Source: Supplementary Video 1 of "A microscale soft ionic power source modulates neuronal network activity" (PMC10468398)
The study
The authors build a soft power source from lipid-supported nanolitre hydrogel droplets holding salt gradients. They attach it to droplets containing neural tissue and image the cells.

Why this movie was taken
It is the early-culture case in a series comparing tissues of different culture ages. The sample is a microtissue of human iPSC-derived neural progenitor cells in a Matrigel sphere, cultured for 3 days and coated with low-salt agarose. It is in droplet no. 1, connected to a droplet device with 0.5 M CaCl2 in its high-salt droplets. Green is Fluo-4, a dye for intracellular calcium (brighter when calcium rises) that does not respond to extracellular calcium. Single panel, confocal; maximum projection of a stack about 50 µm deep, 1.28 s per frame according to the methods. The opening card says 300 s at ×20 speed; its arrow shows the applied ionic current running left to right. No running clock. Scale bar 150 µm.

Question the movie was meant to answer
Does intracellular calcium in the microtissue change while the ionic current is applied, and if so, when and where?

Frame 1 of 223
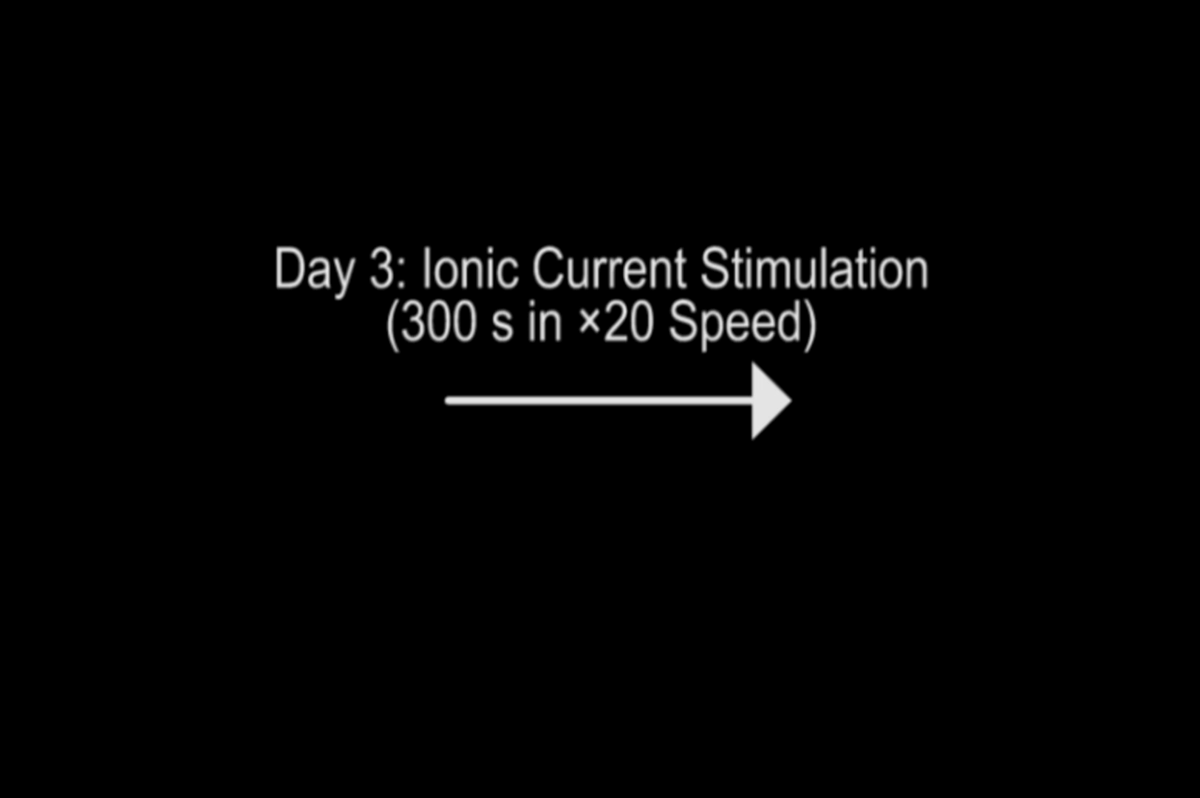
The system is a small ball of human neural progenitor cells, derived from iPSCs and held in Matrigel, whose calcium handling is about to be tested under an ionic current. At rest, such cells keep cytosolic calcium near 100 nM by pumping it out or into the endoplasmic reticulum, against roughly millimolar levels in ordinary medium. Calcium can rise through voltage-gated or other membrane channels, or through release from internal stores, and in other neural progenitor cultures gap junctions and ATP signalling can pass it between neighbours. After only three days in culture, these cells probably have few mature excitable channels or synapses, so they may respond weakly or patchily.

The droplet device turns its salt gradient into a current of moving ions, without electrons flowing through the tissue. In a field running left to right, the downstream face of each cell should be depolarised and the upstream face hyperpolarised. Because the high-salt droplets hold CaCl2, the current may also deliver calcium, which Fluo-4 would report only once it is inside cells.

This frame is the title card, giving the stimulation and its direction. No cells are visible yet, so their resting calcium and any response remain unknown.

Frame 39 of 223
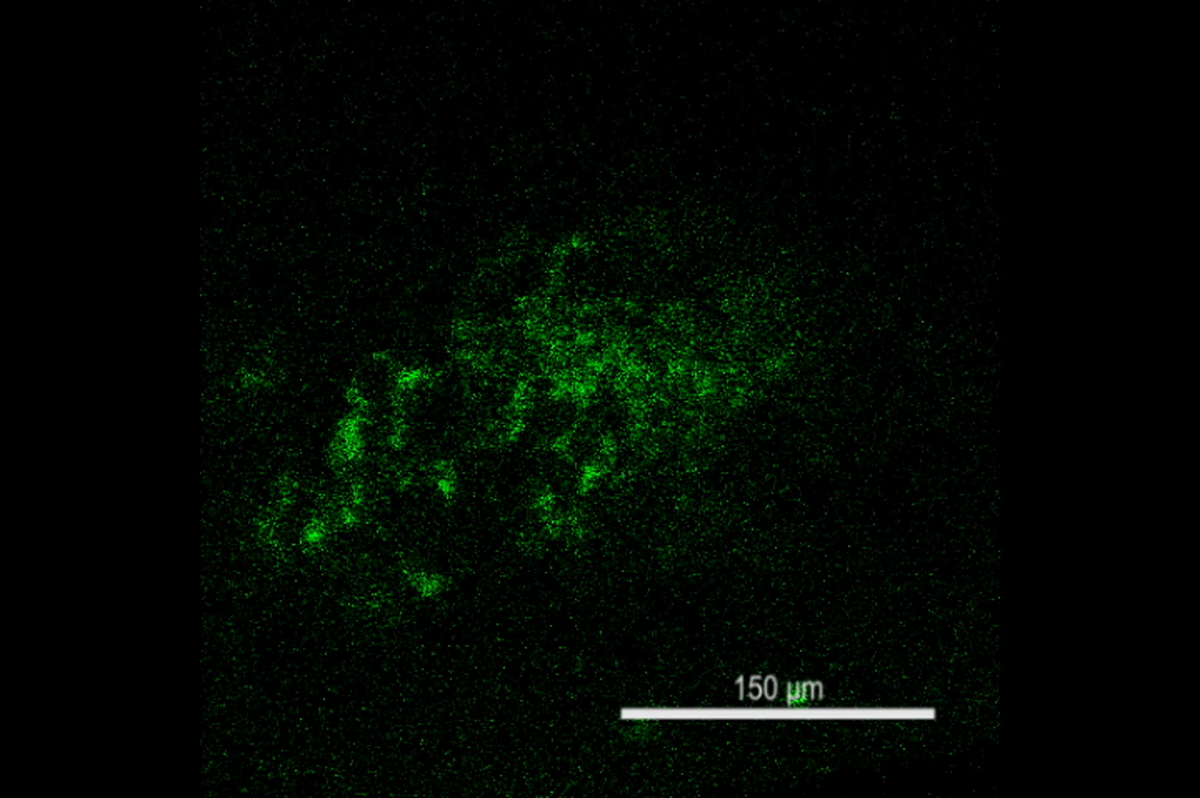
The progenitor cells now come into view with low, uneven Fluo-4 fluorescence, the pattern expected of a young tissue in which most cells keep cytosolic calcium down. On the upstream side, toward the source of the current, small separate patches about 10 to 25 µm across stand out, each probably one or a few cells. Further downstream, the middle of the tissue gives a broader, dimmer haze, probably from crowded cells overlapping in the projected depth.

The brighter patches could be cells holding more calcium, but Fluo-4 intensity also follows dye uptake and cell thickness, and damaged cells can stay bright. Their upstream position is therefore not yet evidence of a response to the field, which in any case should act on opposite faces of every cell.

With no earlier view of the cells, this frame serves as a reference, not necessarily an unstimulated baseline. A response would have to appear as cells brightening above this level.

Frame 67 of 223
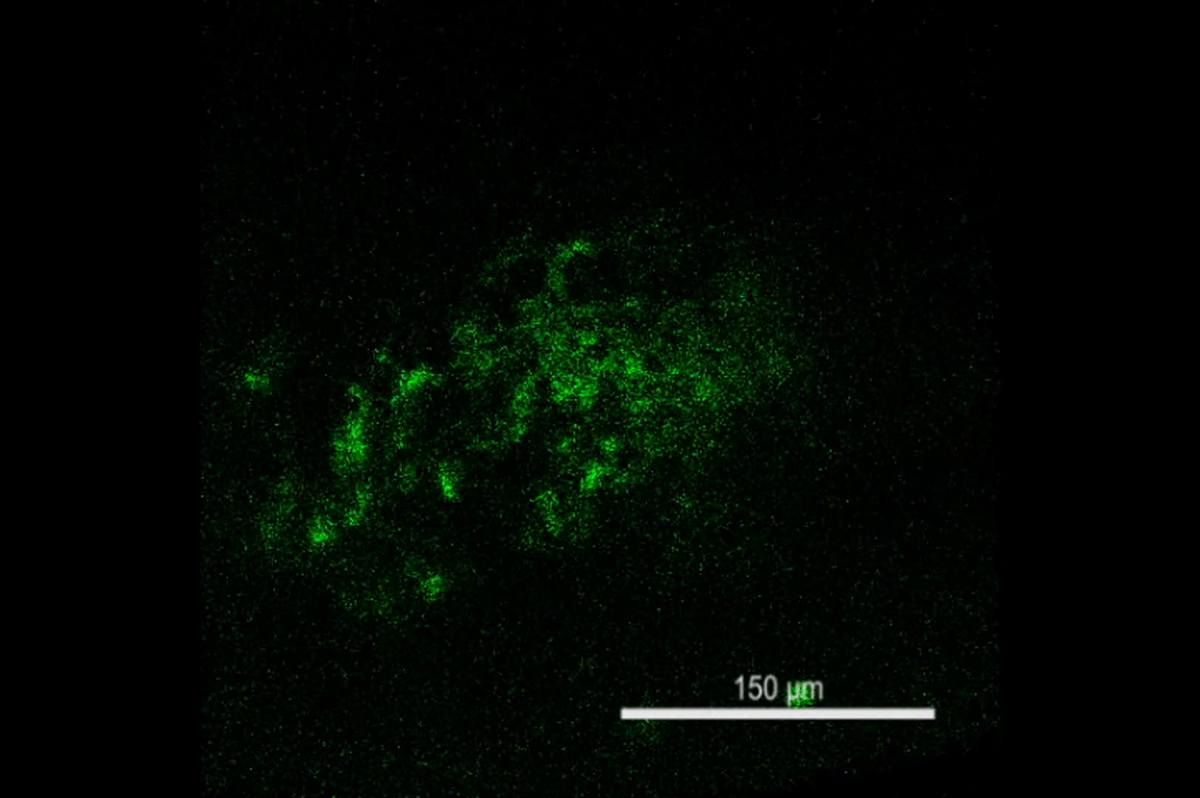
The progenitor cells keep their calcium close to the starting level: the same patches persist on the upstream side and in the middle, and no rise spreads from cell to cell. If the cell frames fill the 300 s given on the opening card, each stands for about 1.6 s and this covers about 45 s. In other glia, calcium waves travel at roughly 10 µm/s or more (cultured astrocytes, PMC5640625; young zebrafish radial glia reach about 10 µm/s, PMC8706707), so one could have crossed the whole tissue in that time.

One small patch, lying apart from the tissue beyond its upstream edge, brightens gradually, perhaps a single cell taking in or releasing a little calcium. One isolated patch is too little to call a tissue response. Elsewhere the cell outlines look clearer mainly because the background between and outside the cells has dimmed, which does not indicate rising calcium.

Pumps and stores may be holding calcium down, or any depolarisation may be too small to open the few voltage-gated channels expected at day 3. Since current onset is not marked, a delayed response remains possible.

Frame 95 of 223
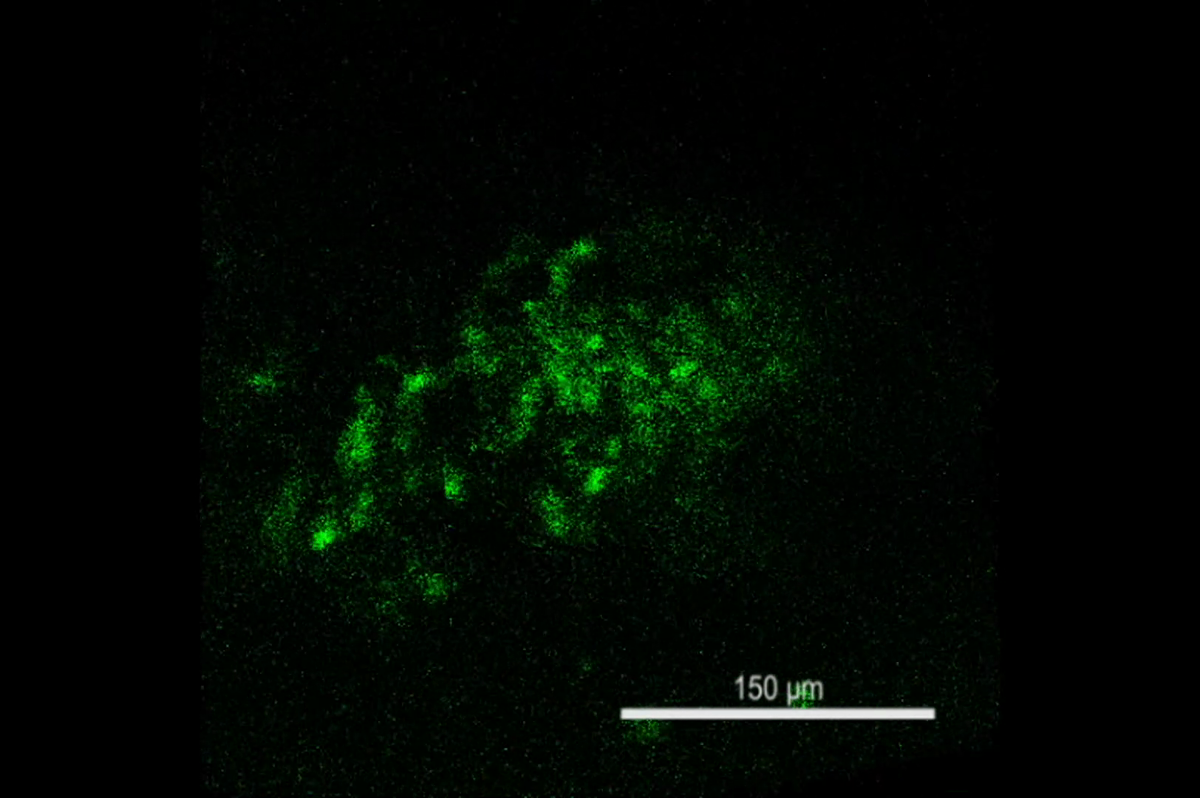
Calcium now seems to be creeping up in a few individual progenitor cells while most of the tissue stays near its starting level. The compact cell at the far upstream edge of the tissue and a single-cell-sized patch in the core each gain about half over this roughly 45 s, mostly in the second half. Patches at the upper edge of the middle and on its downstream side gain less. The separate patch beyond the upstream edge stays bright, so its earlier brightening was not a brief flicker.

The rise is gradual and scattered, with no front travelling along the current or between neighbours. Cells lying apart from the tissue, beside its core and downstream half, also disagree: two faint patches brighten while a brighter one further downstream begins to fade. That fits slow calcium entry or store release in a responsive minority better than the rapid, synchronised firing of a mature network. If entry dominates, weak depolarisation or calcium carried in by the current could be driving it. The tissue shifts by only 1 to 2 µm, too little to explain the larger gains, but most are small, so this is a possible early response rather than proof of one.

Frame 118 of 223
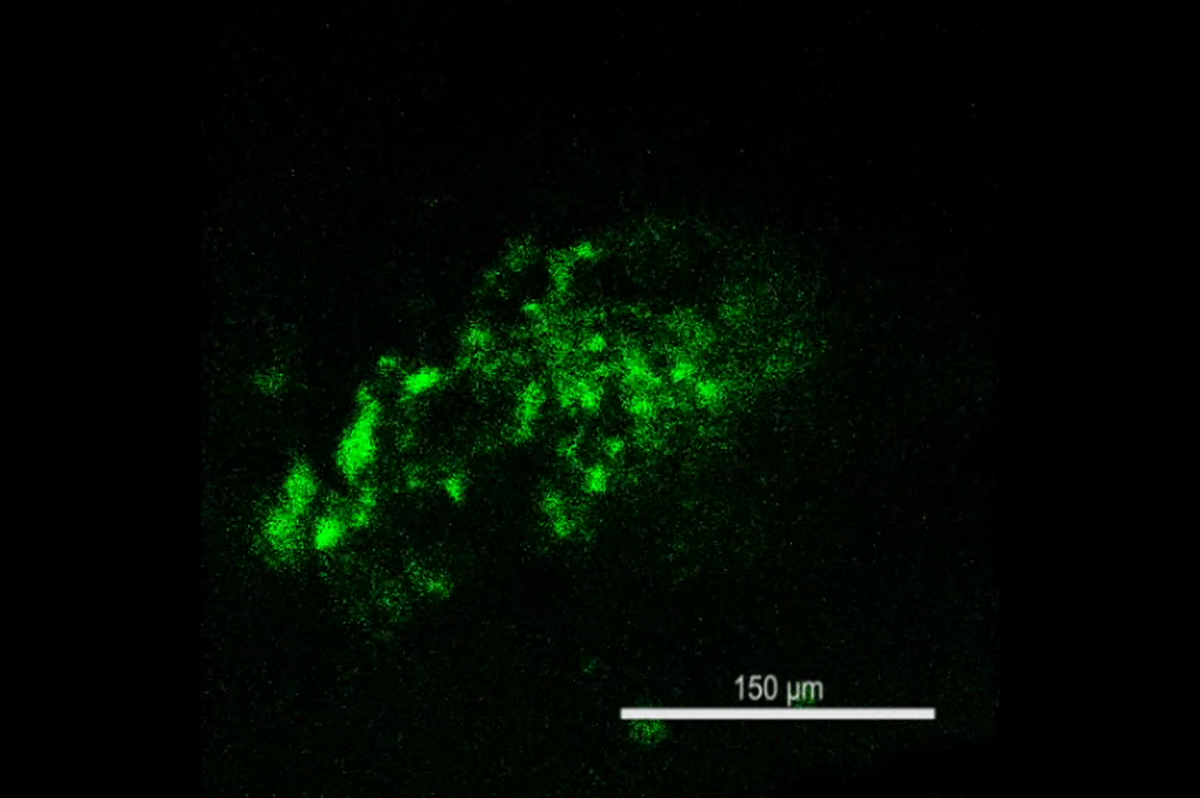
The progenitor cells at the upstream end of the tissue are now raising their calcium clearly, the strongest evidence so far of a real response. Over about 37 s, a dim cluster at the lower upstream edge brightens roughly threefold. An elongated patch and two compact ones nearby rise with it by about half to three quarters, mostly toward the end. The crowded middle rises too, but less: about a third in the core and about half in patches on its downstream side. The separate patch beyond the upstream edge has begun to fade, so a general gain in brightness cannot explain this.

A sustained climb over tens of seconds suggests calcium entry outpacing clearance, perhaps with store release, rather than brief spikes. The upstream bias would fit calcium carried in by the current, or a locally stronger field. The separate upstream patch brightened before the tissue did and now fades first, as expected if whatever drives the rise meets it first. Cells also differ in size of response, perhaps through more calcium channels or leakier, stressed membranes. Their starts overlap too much to show a travelling wave.

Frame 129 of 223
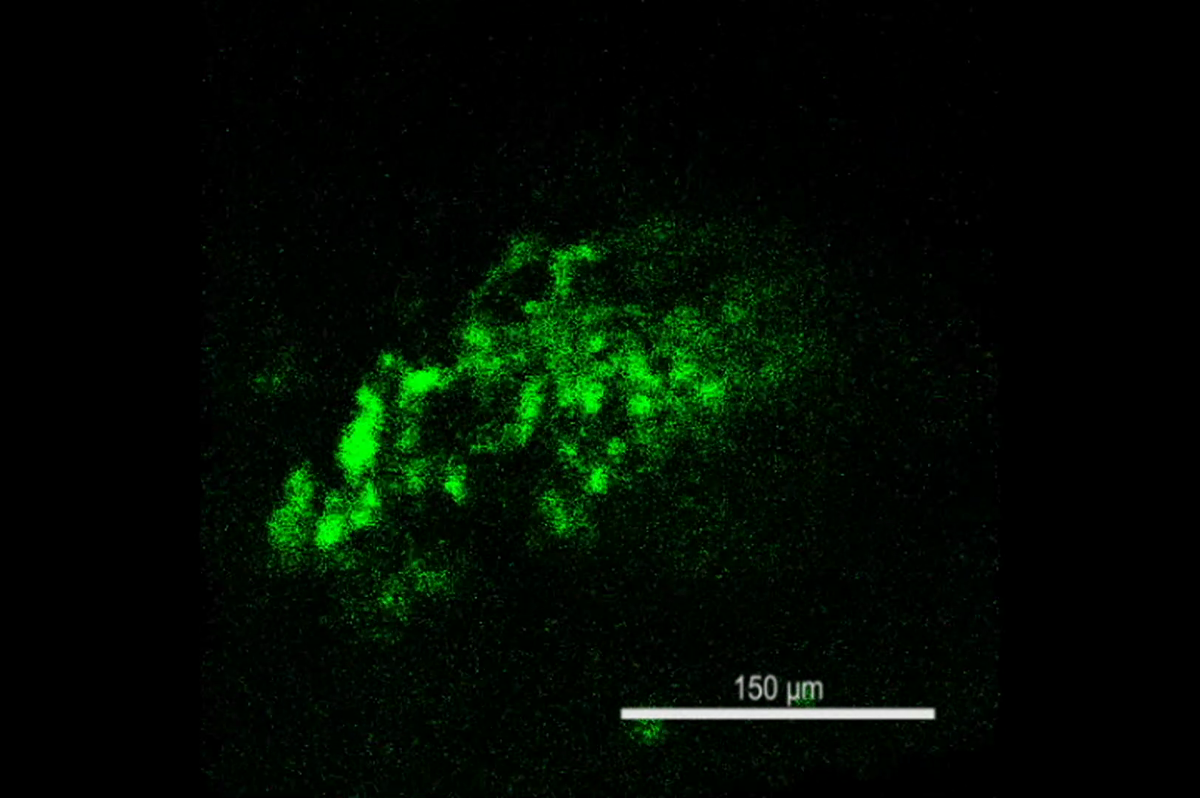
The upstream cells are now falling out of step: calcium starts to drop in the cluster that rose most steeply, while its neighbours hold or keep climbing. Over about 18 s, the far-upstream cluster passes its peak and dims by about a tenth. The elongated patch fills in more brightly, the small patch between it and the compact cell strengthens, and cells just downstream of them begin to show.

The decline could mean that pumps returning calcium to the stores or out of the cell are overtaking entry, making this a slow transient of tens of seconds. Dye leaking from damaged cells, or the cluster shifting out of the imaged depth, could also dim it. Bleaching alone would not spare its neighbours.

The later rise further downstream hints at activity moving with the current, through calcium delivery or cell-to-cell signalling. The crowded middle has joined in: cells along its upper upstream edge gain about half and its core about a quarter, while the most downstream cells hardly change. Staggered thresholds would look similar.

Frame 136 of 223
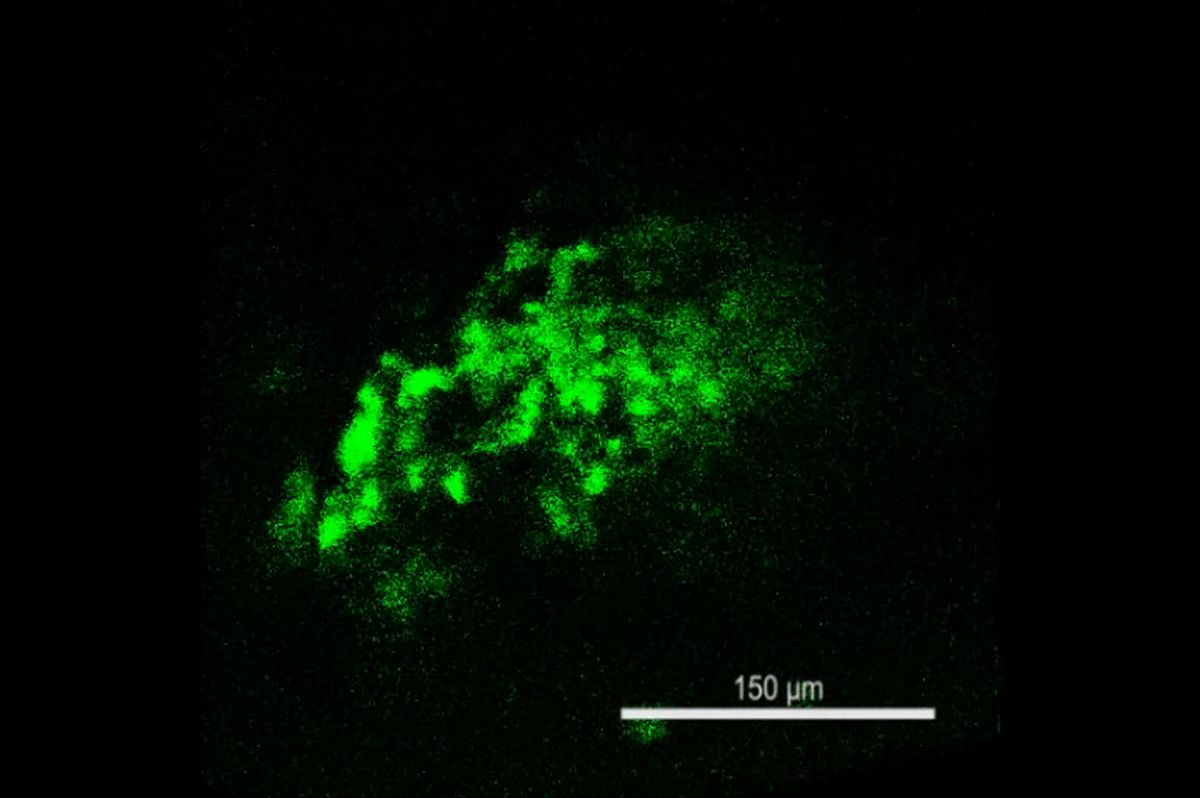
The calcium rise gathers pace in the crowded middle of the tissue, strongest on its upstream side. Over about 11 s, progenitor cells on the upstream side of the core brighten by roughly two thirds and the core itself by about a quarter. Cells just downstream of the core gain only about a tenth. A slanting strip of cells at the core's lower upstream edge also fills in. The far-upstream cluster dims by a third, while the elongated upstream patch stays bright, too close to the display limit to show further rise.

This strengthens the earlier hint that activity shifts downstream: the middle follows the upstream cells by tens of seconds, and within the middle the gain falls off along the current. That is the pattern of an advancing front, though a broad one, because each cell takes tens of seconds to rise and a few patches on the downstream side rose early. Calcium carried by the current, or ATP or gap-junction signalling between neighbours, could produce the delay, as could a higher threshold in the middle cells. The cells keep their positions to within about 0.3 µm, so sideways drift is unlikely, although a small change in depth could contribute.

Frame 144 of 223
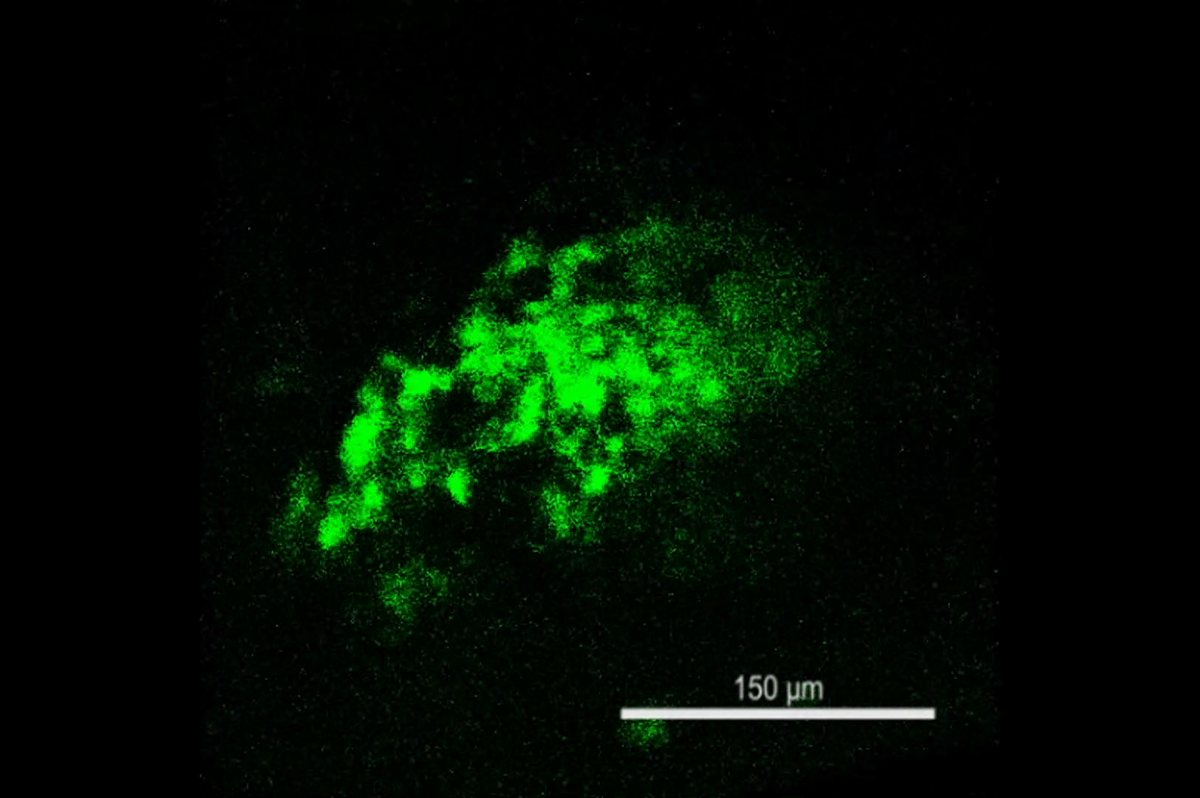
Calcium is still climbing in the crowded middle of the tissue while it falls in the first upstream cells. Over about 13 s, progenitor cells in the core brighten by about a fifth until neighbouring patches merge, and cells just downstream of the core gain about as much. Meanwhile the far-upstream cluster loses about 40% and is approaching its starting level. The elongated upstream patch shrinks only slightly, as if just past its peak.

These opposite changes make a general gain in brightness unlikely, though a slight tilt of the tissue could mimic them. They strengthen the case for activity moving downstream: the steepest rise reached the core about 40 s after the far-upstream cluster, roughly 150 µm away, so the front averages about 3 to 4 µm/s. That is slower than calcium waves in cultured astrocytes, about 9 to 23 µm/s (PMC5640625), where the slower part depends on ATP diffusing outside the cells. Speed alone still cannot separate neighbour signalling from ion delivery or staggered thresholds. The most downstream cells stay faint.

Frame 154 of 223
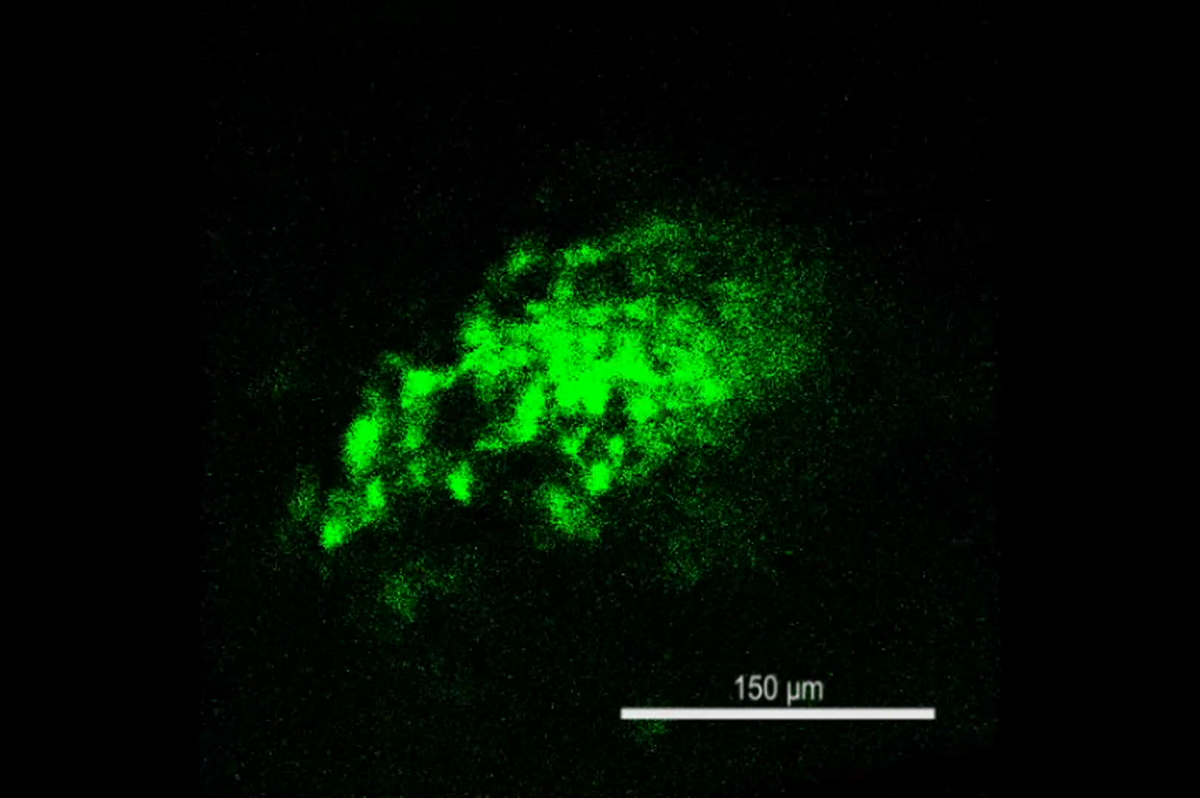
The calcium rise is advancing into the downstream side of the tissue while the core is still filling and upstream cells dim. Over about 16 s, progenitor cells downstream of the core brighten by about a quarter until separate patches merge. The dim cells nearer the downstream end and a patch on the upper downstream side strengthen too, as does a patch at the lower edge. The core gains about a tenth more. The bright part of the elongated upstream patch shrinks by over a quarter and some patches along the upper upstream edge fade. The far-upstream cluster sinks to about its starting brightness.

This order, upstream cells first, then core, then downstream side, supports spread along the current at about 3 µm/s. The gradual handover suits calcium delivery or slow neighbour signalling. A field acting on all cells at once would need graded thresholds to produce it.

Position along the current is not the whole story, however. A separate patch of one or a few cells beside the tissue, level with its downstream half, had brightened and now fades back while tissue cells level with it still rise. Exposure may count too: bare cells could meet outside ions sooner than cells buried in tissue. A slow tilt of the tissue remains possible.

